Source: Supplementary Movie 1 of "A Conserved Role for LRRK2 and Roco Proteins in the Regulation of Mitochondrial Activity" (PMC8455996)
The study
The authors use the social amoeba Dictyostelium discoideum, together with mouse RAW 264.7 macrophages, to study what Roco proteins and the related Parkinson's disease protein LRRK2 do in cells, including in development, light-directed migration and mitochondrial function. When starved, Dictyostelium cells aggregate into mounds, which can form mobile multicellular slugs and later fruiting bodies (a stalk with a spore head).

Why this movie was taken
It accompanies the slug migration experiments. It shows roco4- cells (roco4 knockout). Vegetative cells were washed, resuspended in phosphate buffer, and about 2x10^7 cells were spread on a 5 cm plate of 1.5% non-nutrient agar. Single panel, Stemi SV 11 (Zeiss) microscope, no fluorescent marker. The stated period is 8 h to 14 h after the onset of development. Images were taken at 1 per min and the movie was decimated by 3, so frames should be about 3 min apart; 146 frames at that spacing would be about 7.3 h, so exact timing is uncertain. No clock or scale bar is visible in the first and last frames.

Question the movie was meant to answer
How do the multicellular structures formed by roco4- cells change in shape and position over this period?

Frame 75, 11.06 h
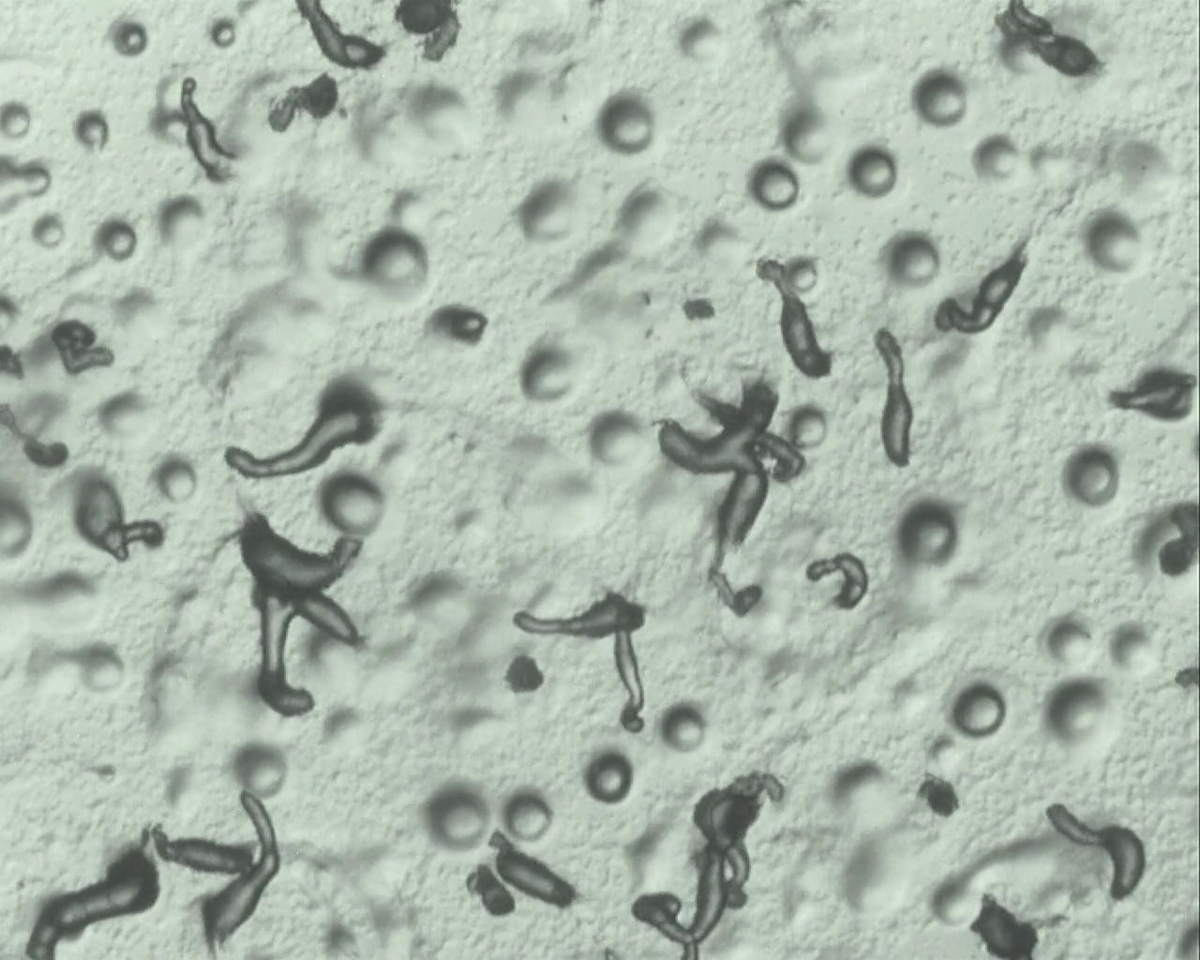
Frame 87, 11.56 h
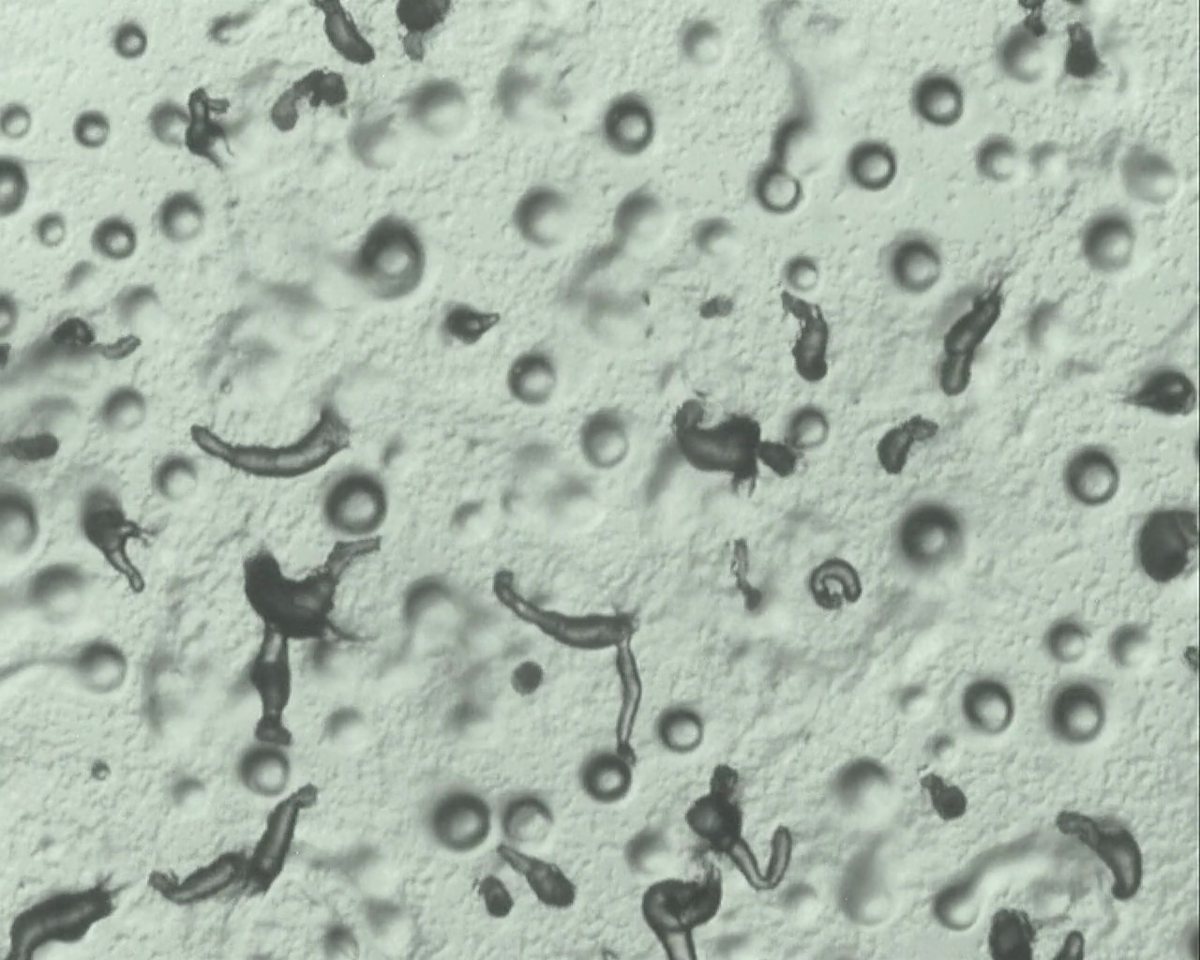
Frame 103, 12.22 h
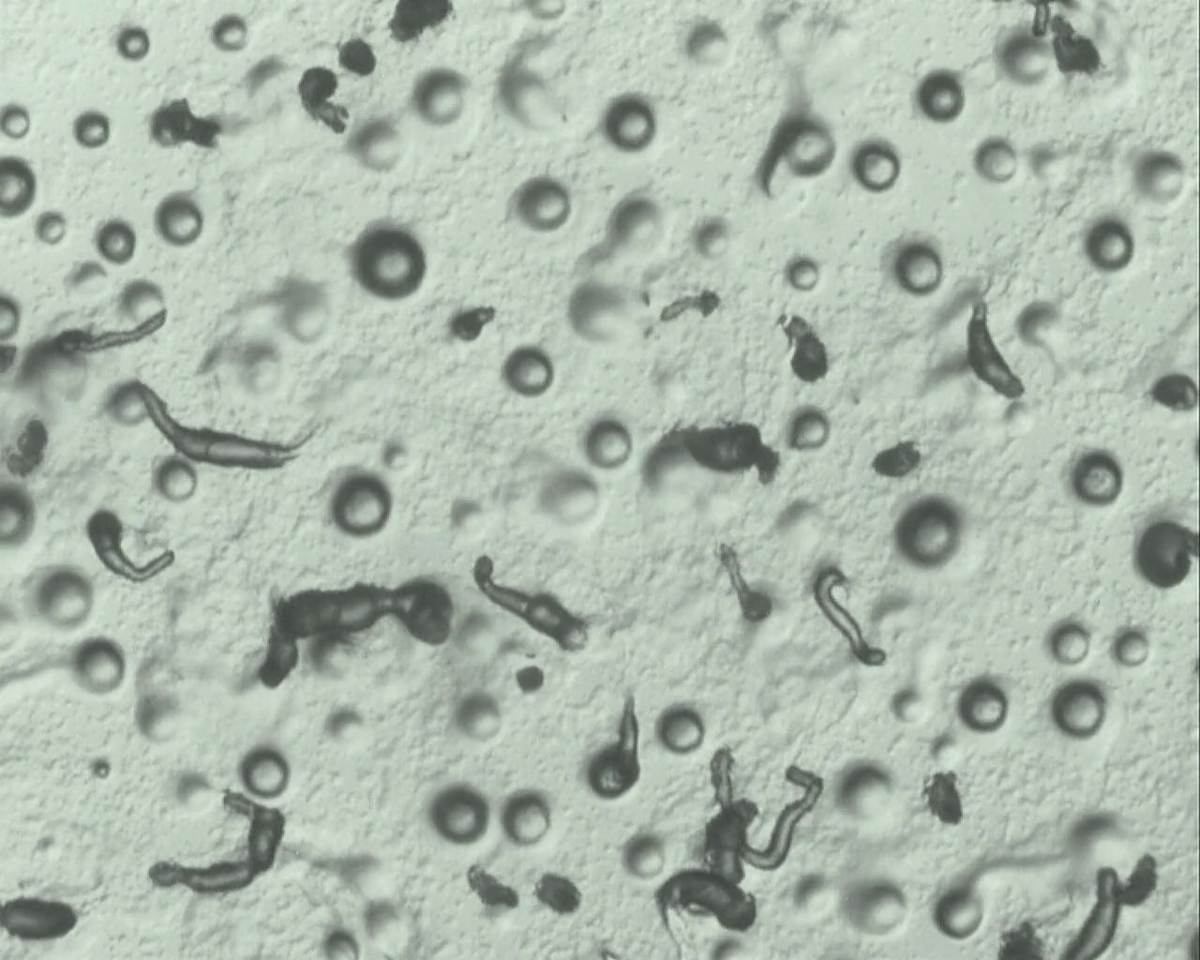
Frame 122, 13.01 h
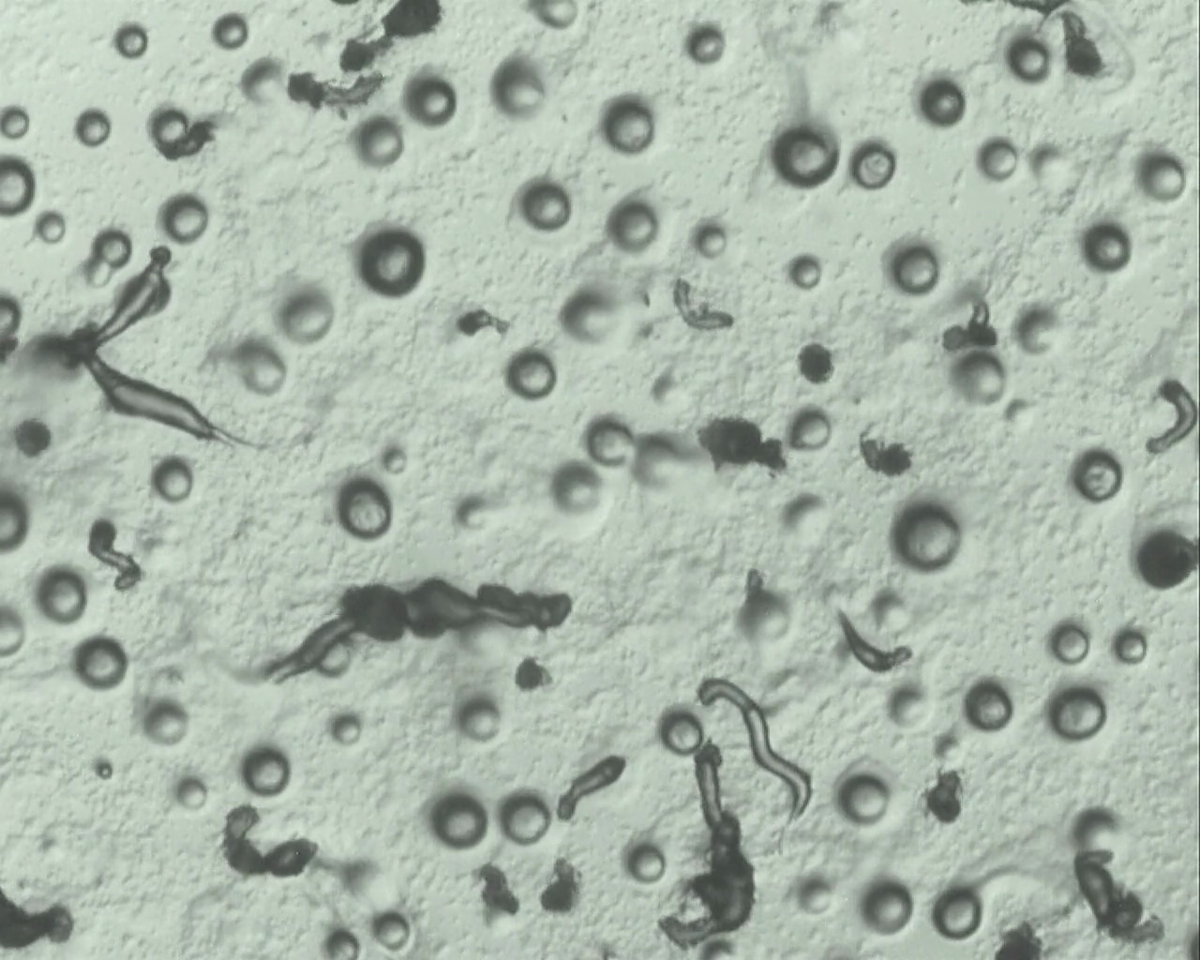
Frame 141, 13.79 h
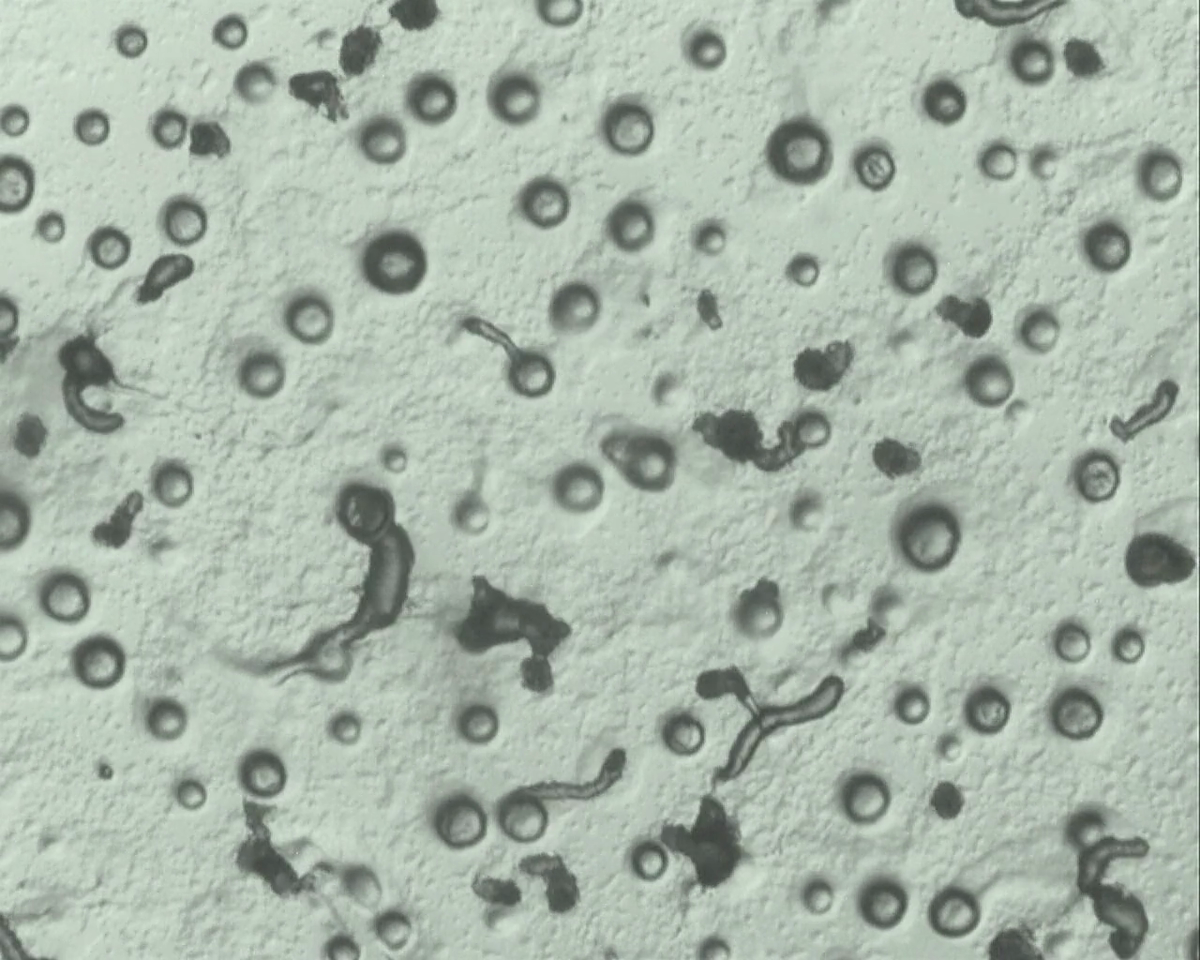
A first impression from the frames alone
Several fronts reach one disc, stop at its edge, flare and withdraw without fusing. Seen: the lower-edge slug sends a narrow front up to this disc at about 11.2 h and its tip flares; the cluster's lower arm comes down to the opposite side at 11.4-11.6 h with a flared end. Both then withdraw. At 13.3-13.6 h another narrow front rises from below, touches the rim, and frays and shortens by 14 h. The disc hardly changes. Inference: repeated approach from opposite sides suggests the disc attracts tips (perhaps by cAMP) while its surface, sheath or height prevents joining. Chance meetings in a crowded field remain possible.

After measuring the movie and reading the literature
Slugs wrap round neighbouring mounds, then let go
In one film of mutant social amoebae, moving slugs touched six stationary round bodies (probably cell mounds) and left each standing, wrapping two of them first, while five others disappeared into slugs, and no homing towards the bodies was detected.

When Dictyostelium slugs and stationary mounds share a crowded agar surface, what happens when they meet? The first reader saw fronts reach one disc, flare and withdraw, and proposed that the disc attracts tips while its surface prevents joining. The tests that would show cause (side views, labelled cells, a cAMP reporter, a wild-type film) cannot be run here. The one attraction test that can be run came out negative.

The encounters exist, with corrections. Two bodies make four visits to the disc. In the first, at about 11.2 h, the tip overlaps the disc image by up to 16 px, sharp while the disc is blurred, and slides off sideways; it did not stop at the edge. The upper arm comes within 4-5 px and is 61 px away by frame 99. The lower slug then runs along the rim, and at frames 128-138 fits a concave end to it before pulling away. The disc was changing from soft shadow to sharp ring during the first visits. The upper arm had frayed about 36 px short of it, and other ends fray where no disc is near, so flaring is not specific to contact.

The discs are probably late-forming mounds: a few were followed condensing from shadows or draining into a neighbour. There is no marker.

Elsewhere the outcome varies. Of 11 discs with a clear encounter, chosen by eye, 6 still stand at the last frame (ring score 41-64, like untouched discs) and 5 have no ring (-0.6 to 5.0, like bare agar). One of the five was sharp when a slug took it up and crawled off. In 2 of the 6 the slug first covered or surrounded the mound, whose interior darkened (128 to 90, 121 to 89) and recovered (127, 125) within minutes to tens of minutes. A slug lying over a mound without joining could look the same. Edge sharpness before contact did not separate outcomes, so the idea that mature mounds resist merging is unproven.

Fronts headed towards discs no more than chance (mean cosine 0.076, null -0.14 to 0.13), but a planted control reached only 0.139, so the test is weak. Against pure chance, bodies were scarcer near discs than expected, though the disc list favours clear ground.

Figure 1, the passages read and the supplement do not discuss such contacts, and Figure 1A has roco4- still as mounds at 16 h, at odds with this movie. The nearest paper opened reports dhkD-null mobile mounds colliding seemingly at random and fusing about half the time. What is left as new is small: two wraps and releases in one film.

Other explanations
1. Discs attract tips, e.g. by cAMP: no heading bias at three distances, but low power; weak or short-range attraction is not excluded (15%).
2. Mature mound surface or sheath blocks merging: cupped contact and 2 of 11 wraps released fit. Against: a sharp disc was engulfed, and edge slope before contact overlaps, 4.7-9.7 over 8 visits at the 6 discs left standing versus 4.5-8.3 for 5 taken up (some centre fits imperfect). A tendency at most (20%, compatible with the main explanation).
3. Different heights, no real contact: fits visit 1 and could also produce the transient darkening in the 2 wraps (a slug lying over a mound); the rim-shaped ends in visit 4 and the wraps favour contact. Untested without side views (20%).
4. Active avoidance by a repellent: depletion near discs fits, but is confounded by how discs were listed; repeated contact argues against it (15%).
5. Discs are droplets or fallen spore heads: condensation from shadows, bridging and conversion to a crawling body argue against it for the few discs followed; untested for the others (7%).
6. Uptake is only occlusion: 5 of 5 have no ring at frame 146 after the slugs shift, which argues against it, though part of one body still lies over or near two of the sites (5%).

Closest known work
Nearest: PMC3783435 (passages opened). dhkD-null mobile mounds collide, moving seemingly at random, and about half the collisions fuse. Same: random-looking collisions on agar with fusing and non-fusing outcomes (here 5 of 11 taken up). Left as new: slug against a stationary mound rather than two mobile mounds, a different mutant, and 2 cases of wrapping followed by release, which the passages read do not mention.
PMC2726288 (passages opened): DIF-less slugs are thin and break up, leaving a non-moving rear part; no collisions in the passages read.
PMC2890595 (passages opened): cpnA-null time-lapse, large mounds and slugs; no release after contact in the passages read.
PMC4627915 (opened by keyword): slug migration and kin recognition; nothing relevant returned.
PMC6478855 and PMC12088058 (listings only): cAMP waves from slug tips, slugs described as chemotactic to cAMP; background only.

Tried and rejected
Automatic ring detection missed most discs and flagged dark clumps; discs were hand-listed from frame 111. First statistics run gave no output, rewritten. Maturity rule by edge sharpness: outcomes overlap. Attraction by heading: null and weak. Whole-field proximity: depletion, not enrichment, selection-biased; 2,357 skeleton tips include many spurs, so tip g-values are rough. Mass exchange during wraps: radius changes (362: 28.5 to 32.5 px; 643: 23 to 19.5) lie within scatter of untouched discs (930: 36.5 to 30.5), so neither exchange nor its absence is claimed. One 'empty' control point in a check lay beside a disc and was set aside for that reason. Gaps of 33-41 px at frames 74-76 and 133-140 in a check are the tip dropping below threshold, not retraction (compare). Not run: exhaustive encounter census, blind scoring.

